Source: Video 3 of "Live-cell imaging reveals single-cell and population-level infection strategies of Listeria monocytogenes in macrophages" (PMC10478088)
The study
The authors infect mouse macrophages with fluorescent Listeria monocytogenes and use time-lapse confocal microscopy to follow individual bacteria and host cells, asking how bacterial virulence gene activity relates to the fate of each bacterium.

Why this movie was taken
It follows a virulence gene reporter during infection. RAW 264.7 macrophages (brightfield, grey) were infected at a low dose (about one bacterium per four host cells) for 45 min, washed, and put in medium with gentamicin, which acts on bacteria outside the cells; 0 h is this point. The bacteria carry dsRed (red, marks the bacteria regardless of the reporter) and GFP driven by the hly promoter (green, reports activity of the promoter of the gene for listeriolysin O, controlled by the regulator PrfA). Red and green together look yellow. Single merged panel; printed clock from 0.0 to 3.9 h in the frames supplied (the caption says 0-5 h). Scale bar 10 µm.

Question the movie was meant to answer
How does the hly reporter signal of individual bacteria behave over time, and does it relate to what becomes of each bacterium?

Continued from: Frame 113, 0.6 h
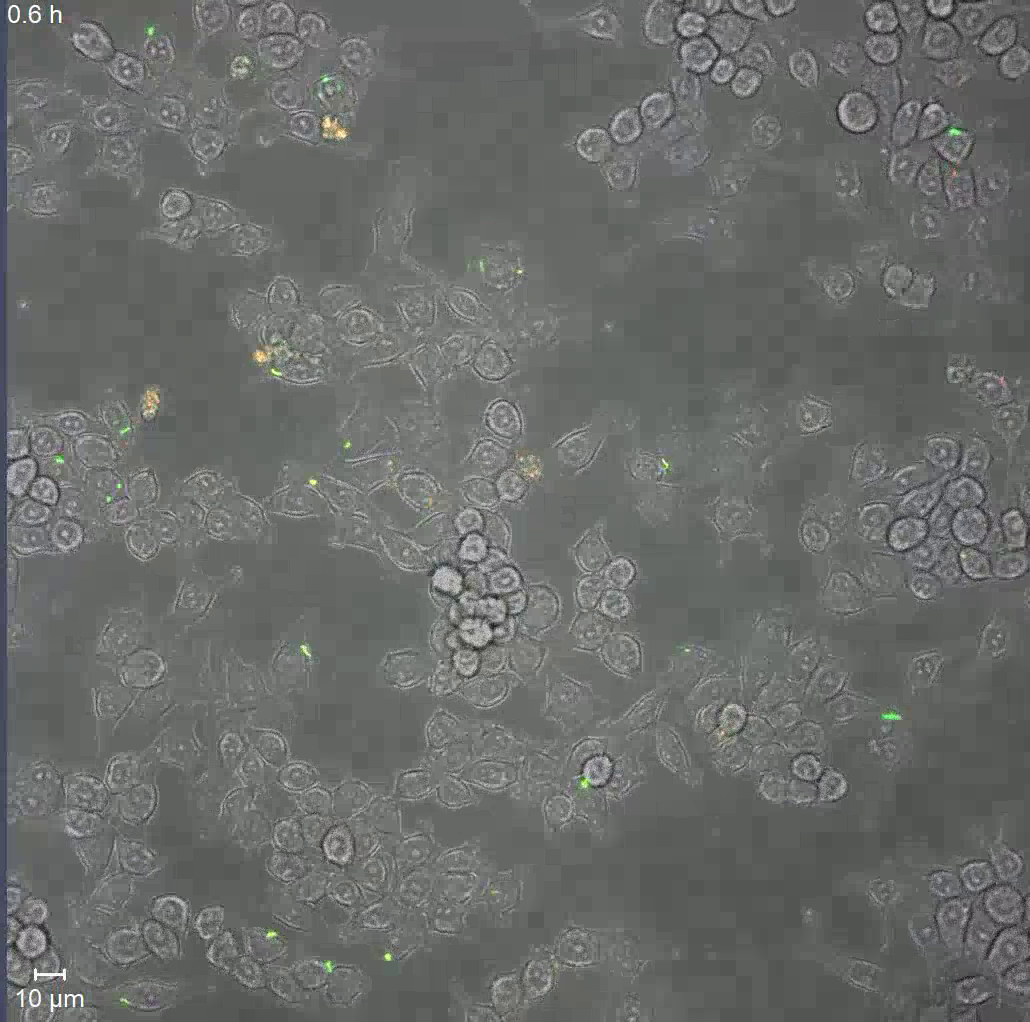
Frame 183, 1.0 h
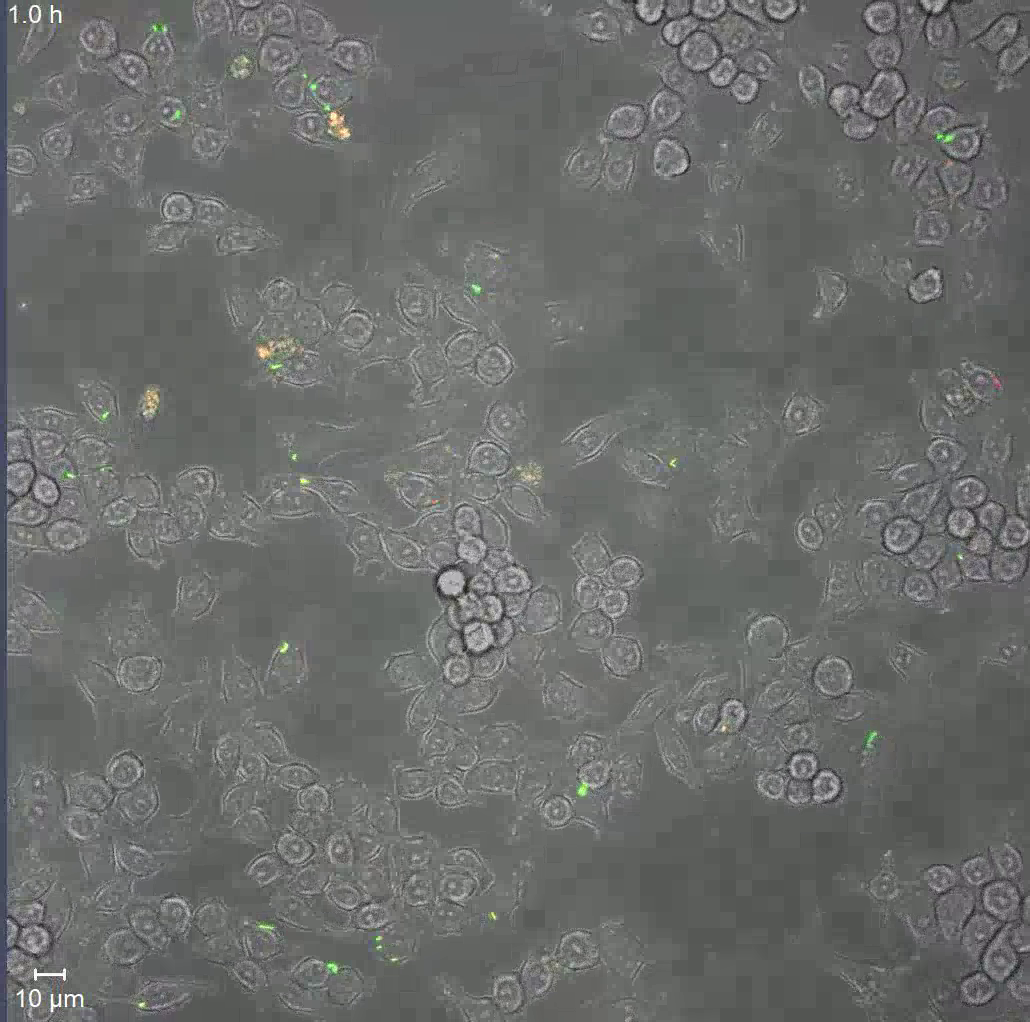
Some GFP-bright Listeria are probably beginning to multiply, the first such hint at a plausible time, although no complete division can be followed. The GFP-positive area of the lower-central bacteria grows from about 13 to 20 µm² and that of the upper-right rod from about 12 to 18 µm², the latter now resembling two joined segments. In the upper-left group, one rod at a macrophage's edge becomes two adjacent spots, and a further GFP-positive bacterium appears on another host. Near the bottom a single spot is replaced by several short rods. Since about 25 minutes have passed and uptake began earlier, division fits, but separating aggregates or neighbours entering focus could look the same.

The reporter keeps diverging elsewhere. The late-activating bacterium in the lower macrophage gains GFP severalfold while remaining a single rod. The central rod that was losing GFP now shows little but dsRed in the same macrophage, with no growth, which fits a bacterium held in an acid phagosome or damaged, though no marker shows either.

The far-right dsRed-dominant bacterium persists singly without evident GFP, and the lower-left rod at its macrophage's edge turns without clear division. Another large rounded macrophage near the upper-right group gives way to smaller cells around 0.9 h, consistent with host division.

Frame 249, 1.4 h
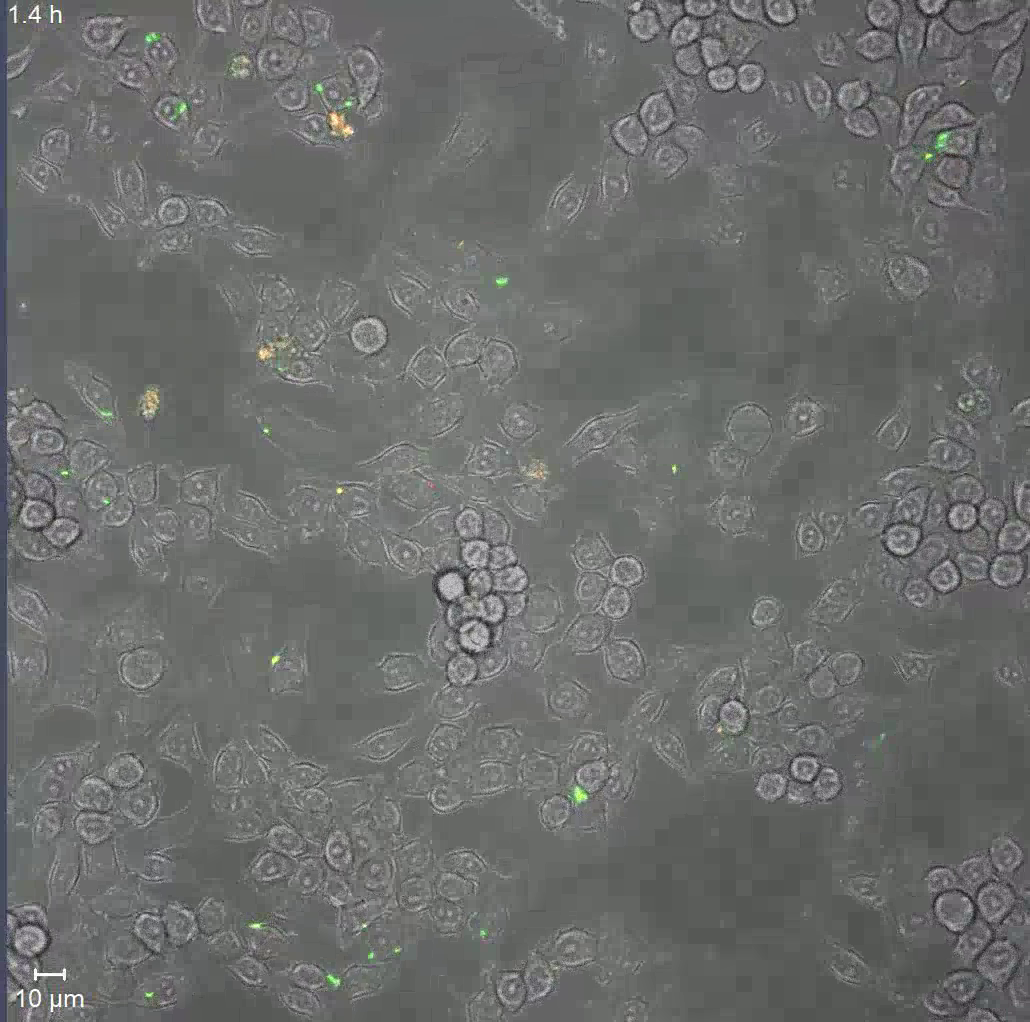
A few GFP-bright Listeria now look likely to be multiplying inside macrophages. The upper-right group gains bacterial signal in stages, from two joined segments to several patches around its hosts, with GFP-positive area nearly doubling, and the lower-central bacteria grow into a larger compact patch. Division is therefore more convincing than at 1.0 h, although arrival of neighbours in focus remains possible. The short rods near the bottom spread apart, as independent bacteria would.

Growth is uneven. The isolated macrophage's rod lengthens and turns, then looks compact again with both signals, so it shows no lasting increase despite its reporter signal; it lies along the cell's edge and may not be inside. In the central cluster, the bacterium that lost its GFP persists as a single dsRed spot in the same macrophage.

A GFP-positive rod moves steadily about 12 µm alongside a thin macrophage. Roughly 0.5 µm/min is slow for actin-driven travel, so host migration is likelier.

The GFP-bright rod in the right-hand gap fades gradually and shortens from about 7 to 5 µm. With no clear host around it, gentamicin killing is plausible, but focus loss or breakage could contribute. The far-right dsRed-dominant bacterium also disappears. Meanwhile, a large rounded macrophage in the lower-right group divides around 1.2 h, and another rounds up near the left-centre clump, probably entering mitosis.

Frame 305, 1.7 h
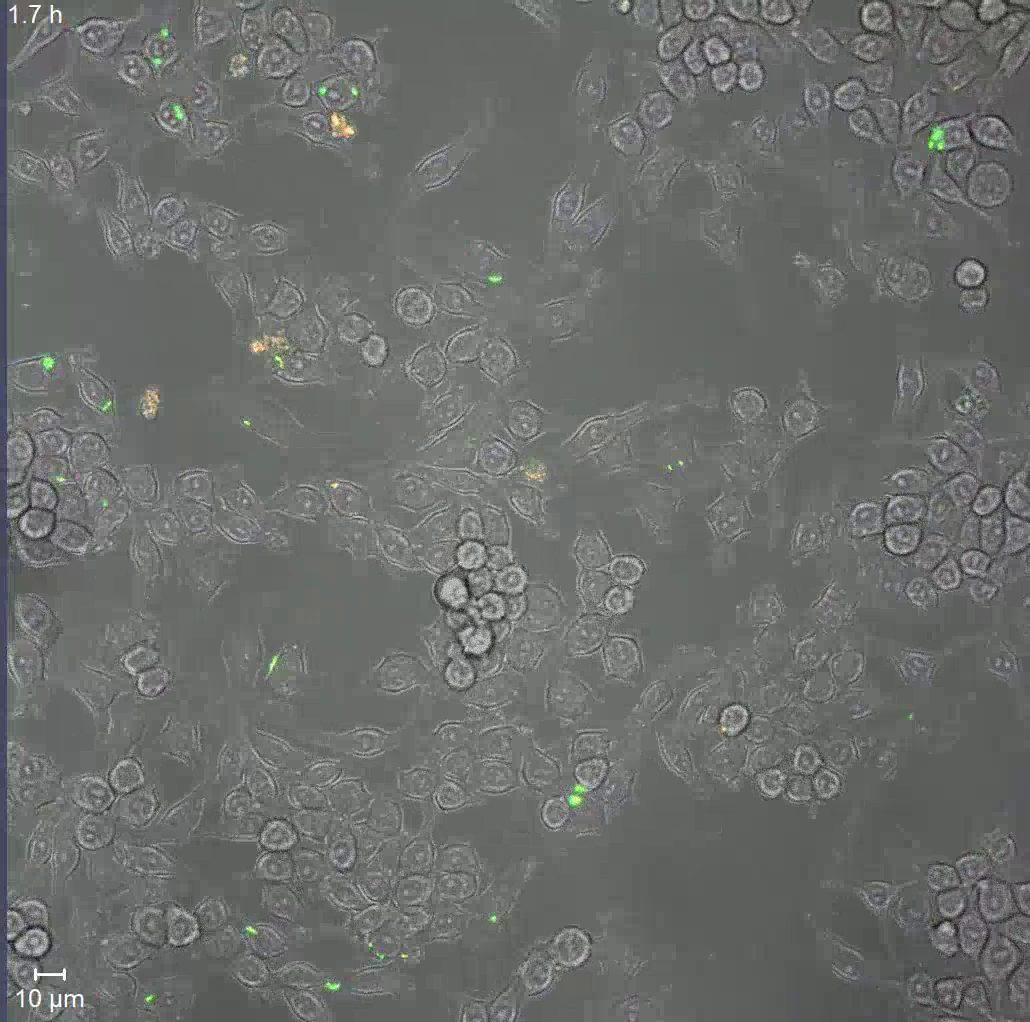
Several GFP-bright Listeria are now probably multiplying in or on their macrophages. In the upper-right group, the patches gather into a compact cluster of several spots around one host, and beside the lower-central pair of macrophages one bright patch resolves into two. In the lower macrophage whose reporter switched on late, the bacterium keeps a GFP-dominated signal but remains a small patch.

The rod in the right-hand gap does not multiply: it shrinks to a dim speck that drifts through the cell-free space, which again favours a dying extracellular bacterium or fragment, though it may also be leaving focus.

The isolated macrophage's rod stretches to about 7 µm after 1.6 h along the cell's edge, long enough for bacteria joined end to end. This weakens my view that it was not growing, but its earlier lengthening reversed. The GFP-bright cluster at the left edge is carried in by a migrating macrophage, so it is not new growth.

The central bacterium that lost its GFP stays a single dsRed spot and dims almost out of view, which could be focus loss or killing.

The rounded macrophage near the left-centre clump divides by about 1.5 h, confirming mitosis. Two more divide by 1.7 h, so uninfected hosts keep proliferating.

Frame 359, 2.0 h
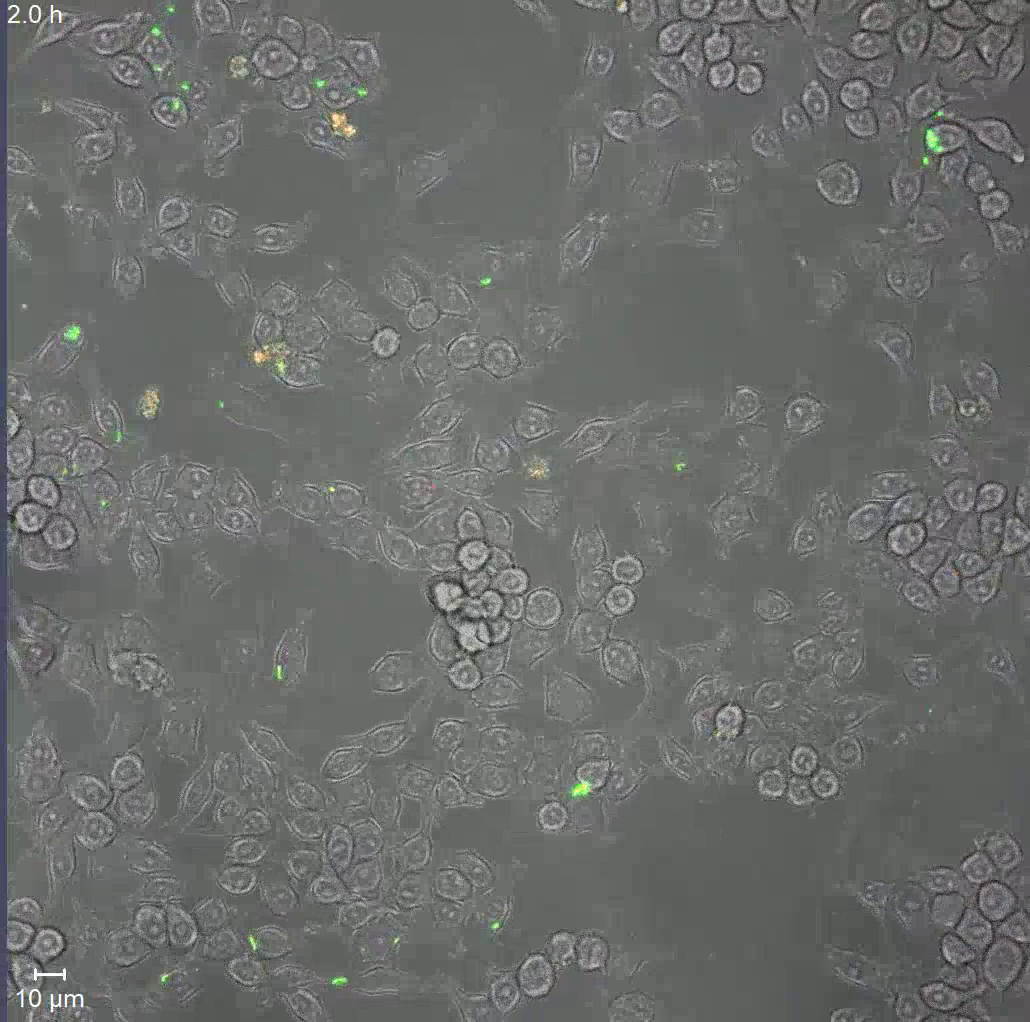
GFP-bright Listeria keep accumulating and begin to disperse around some macrophages, but growth remains uneven. In the upper-left group, a rod on one macrophage lengthens, then appears as separate spots. In the upper-right group, smaller GFP spots lie on either side of the compact cluster. Division followed by cytosolic movement or spread to neighbouring cells is plausible, but focus and host movement could contribute, and no bacterium is seen crossing between cells.

Near the left edge, a migrating macrophage carries its cluster about 13 µm at one end, so this travel is host-driven. The thin macrophage near the central-left clump likewise keeps a single small rod at its advancing tip.

The lower-central patches merge again, and their GFP-positive area hardly changes over the interval, so growth there is not continuous in this plane. The remnant in the right-hand gap stays a single dim speck. The isolated macrophage's rod looks shorter or bent, again without lasting increase.

The central dsRed spot brightens again in the same macrophage, still without GFP. Its dimming was therefore focus rather than disappearance, and the bacterium persists after losing its reporter signal without visible growth. A rounded uninfected macrophage near the central-left clump divides around 1.9 h.

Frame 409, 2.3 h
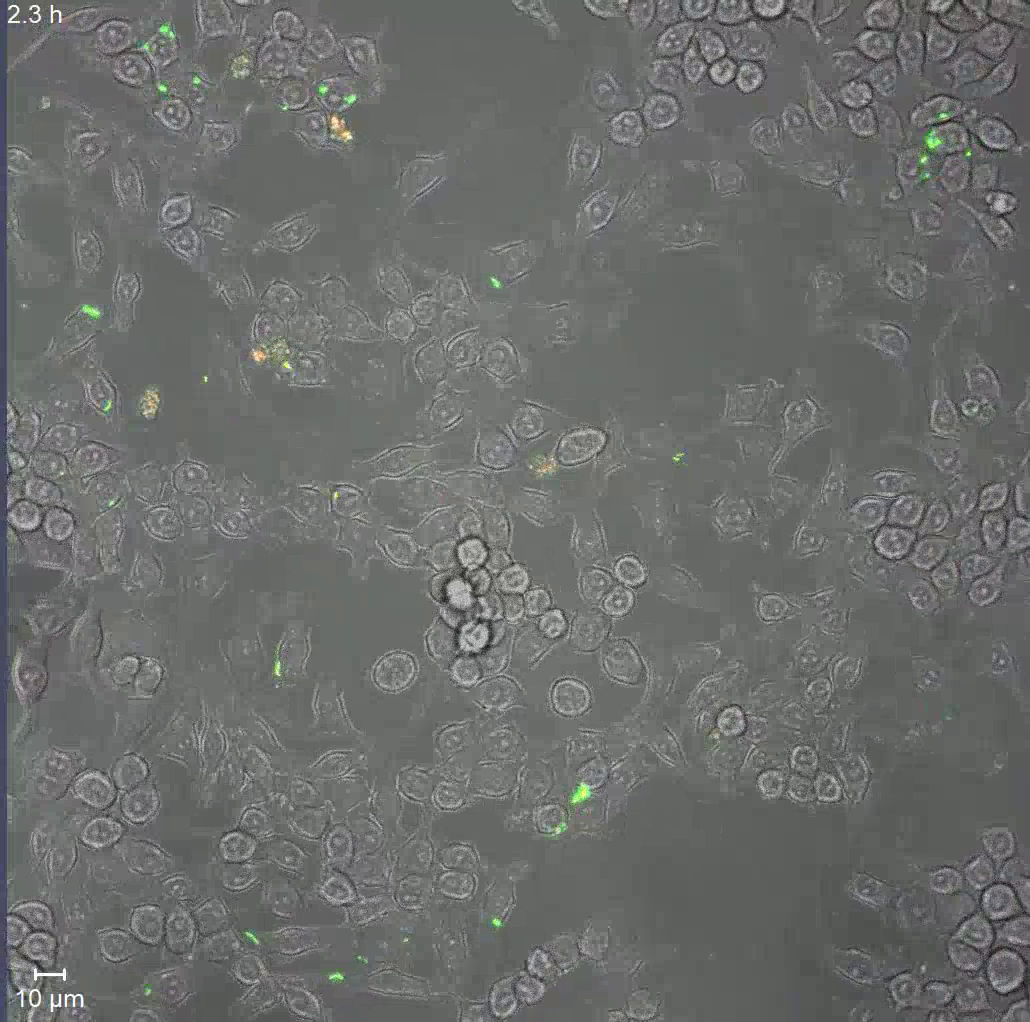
Listeria are probably spreading among neighbouring macrophages as well as multiplying. In the upper-right group, the compact GFP-bright cluster breaks up into several spots scattered over adjoining hosts. Below centre, a new GFP patch appears late in the interval on the rounded macrophage beside the bright patch, which remains. Cytosolic Listeria are known to push into neighbours on actin tails, but no transfer is visible here, and a focus change or contact between hosts could look similar.

The isolated macrophage's rod lengthens again to about 8 µm, favouring slow growth or an unseparated chain, though earlier lengthening reversed. Near the left edge, the migrating macrophage carries its cluster about 9 µm farther, and the cluster becomes elongated. GFP stays strong in these groups, so sustained hly reporter signal accompanies bacterial accumulation.

The central dsRed-dominant spot disappears again without gaining GFP, leaving its fate unresolved. Hosts also keep proliferating: one large macrophage beside the central clump divides, and two nearby round up, probably entering mitosis.

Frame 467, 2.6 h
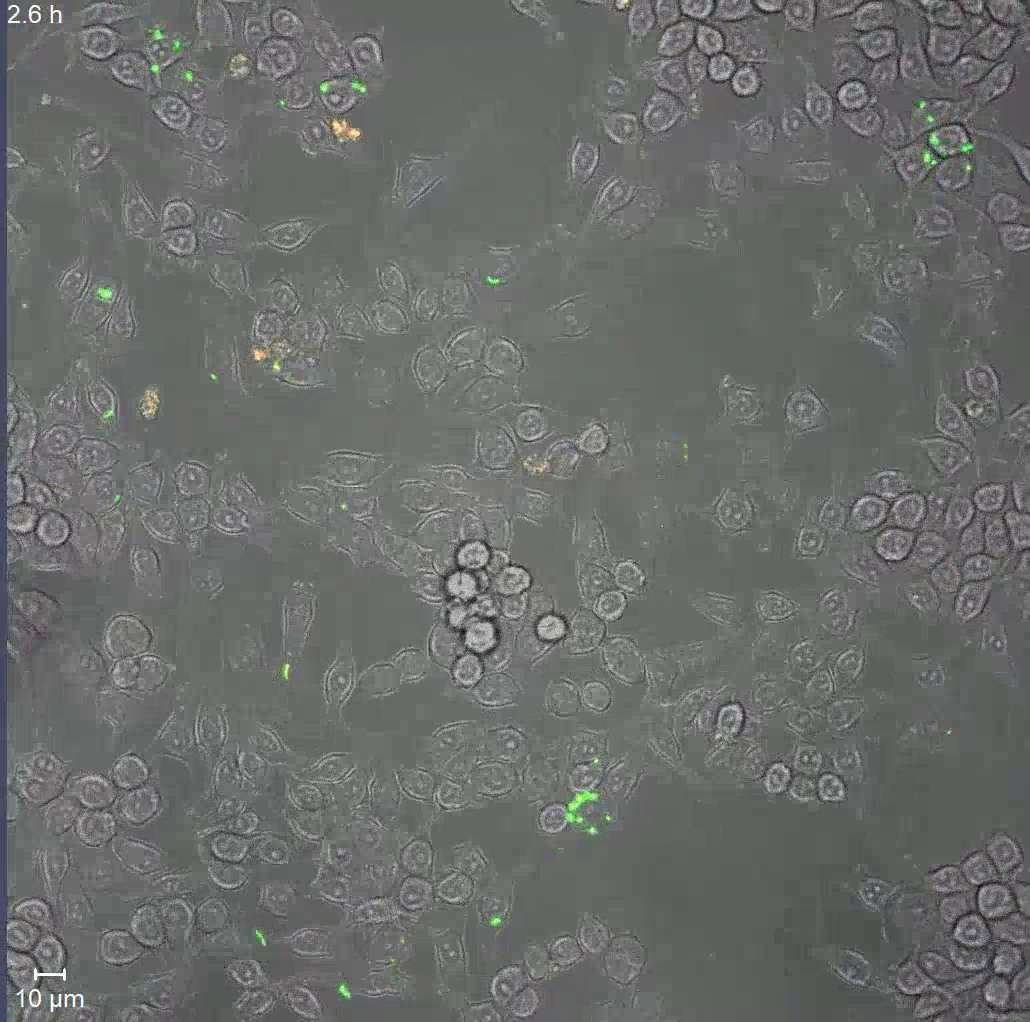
Listeria in the lower-central focus begin to disperse through or around their host, probably after multiplying in a confined group. The compact GFP-bright mass stays together until just after 2.4 h, then within a minute or two sends several spots outward, so that bacteria briefly span about 27-29 µm. The mass itself remains the largest patch, then lengthens along its host as outlying spots draw closer. Separation this fast cannot be division, so bacteria already present must have moved apart. Escape into the cytosol followed by actin-driven movement is plausible, as is loosening of an aggregate or host rupture; no actin or membrane marker distinguishes these. GFP-positive area in this focus roughly doubles over the interval, partly because clumped bacteria spread out. The GFP patch I placed on the neighbouring rounded macrophage moves off its lower edge, weakening the case for spread into that cell.

In the upper-right group, bacteria now lie mainly around the edges of adjoining hosts. All these dispersing bacteria retain strong GFP. The lower-left rod, by contrast, shortens to about 6 µm and is left at the trailing end of its macrophage as the cell pulls away, which suggests it was attached outside rather than enclosed.

The two rounded macrophages beside the central clump each divide by 2.5 h, confirming mitosis, and another above it also divides.

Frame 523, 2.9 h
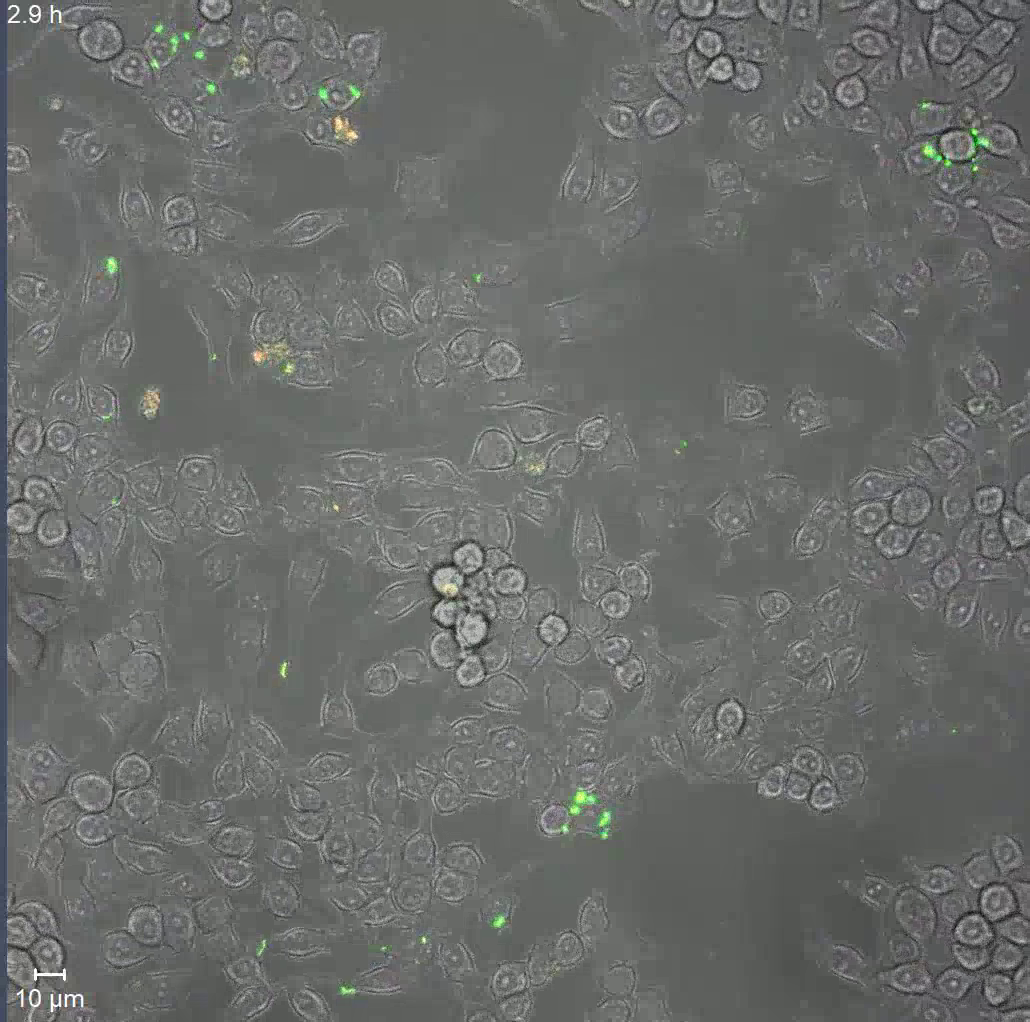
Listeria in the main foci remain confined around one or a few hosts instead of spreading farther. In the lower-central focus, the scattered spots become a few compact patches ringing roughly one macrophage. Local multiplication into microcolonies could do this, but so could regrouping as the host moves. This weakens my idea that their break-up began sustained actin-driven dispersal. The upper-right bacteria likewise rim a host that has rounded, either for mitosis or from infection stress.

Near the left edge, the macrophage carries its compact GFP-bright cluster another 10 µm or so, without scattering it. In the lower-left gap, the macrophage moves off completely and leaves its rod behind, about 6 µm long and with no clear cell around it. The rod was therefore probably stuck to the host's surface, where gentamicin could reach it, so its failure to grow says little about bacteria inside cells. Its lasting GFP shows that reporter signal can persist without growth.

A small GFP-positive spot in the central group becomes dsRed-weighted. GFP's stability makes focus or imperfect channel overlap likelier than promoter shutdown alone. A dual-signal spot appears in the rounded-cell clump within minutes, probably debris or autofluorescence coming into focus instead of new infection.

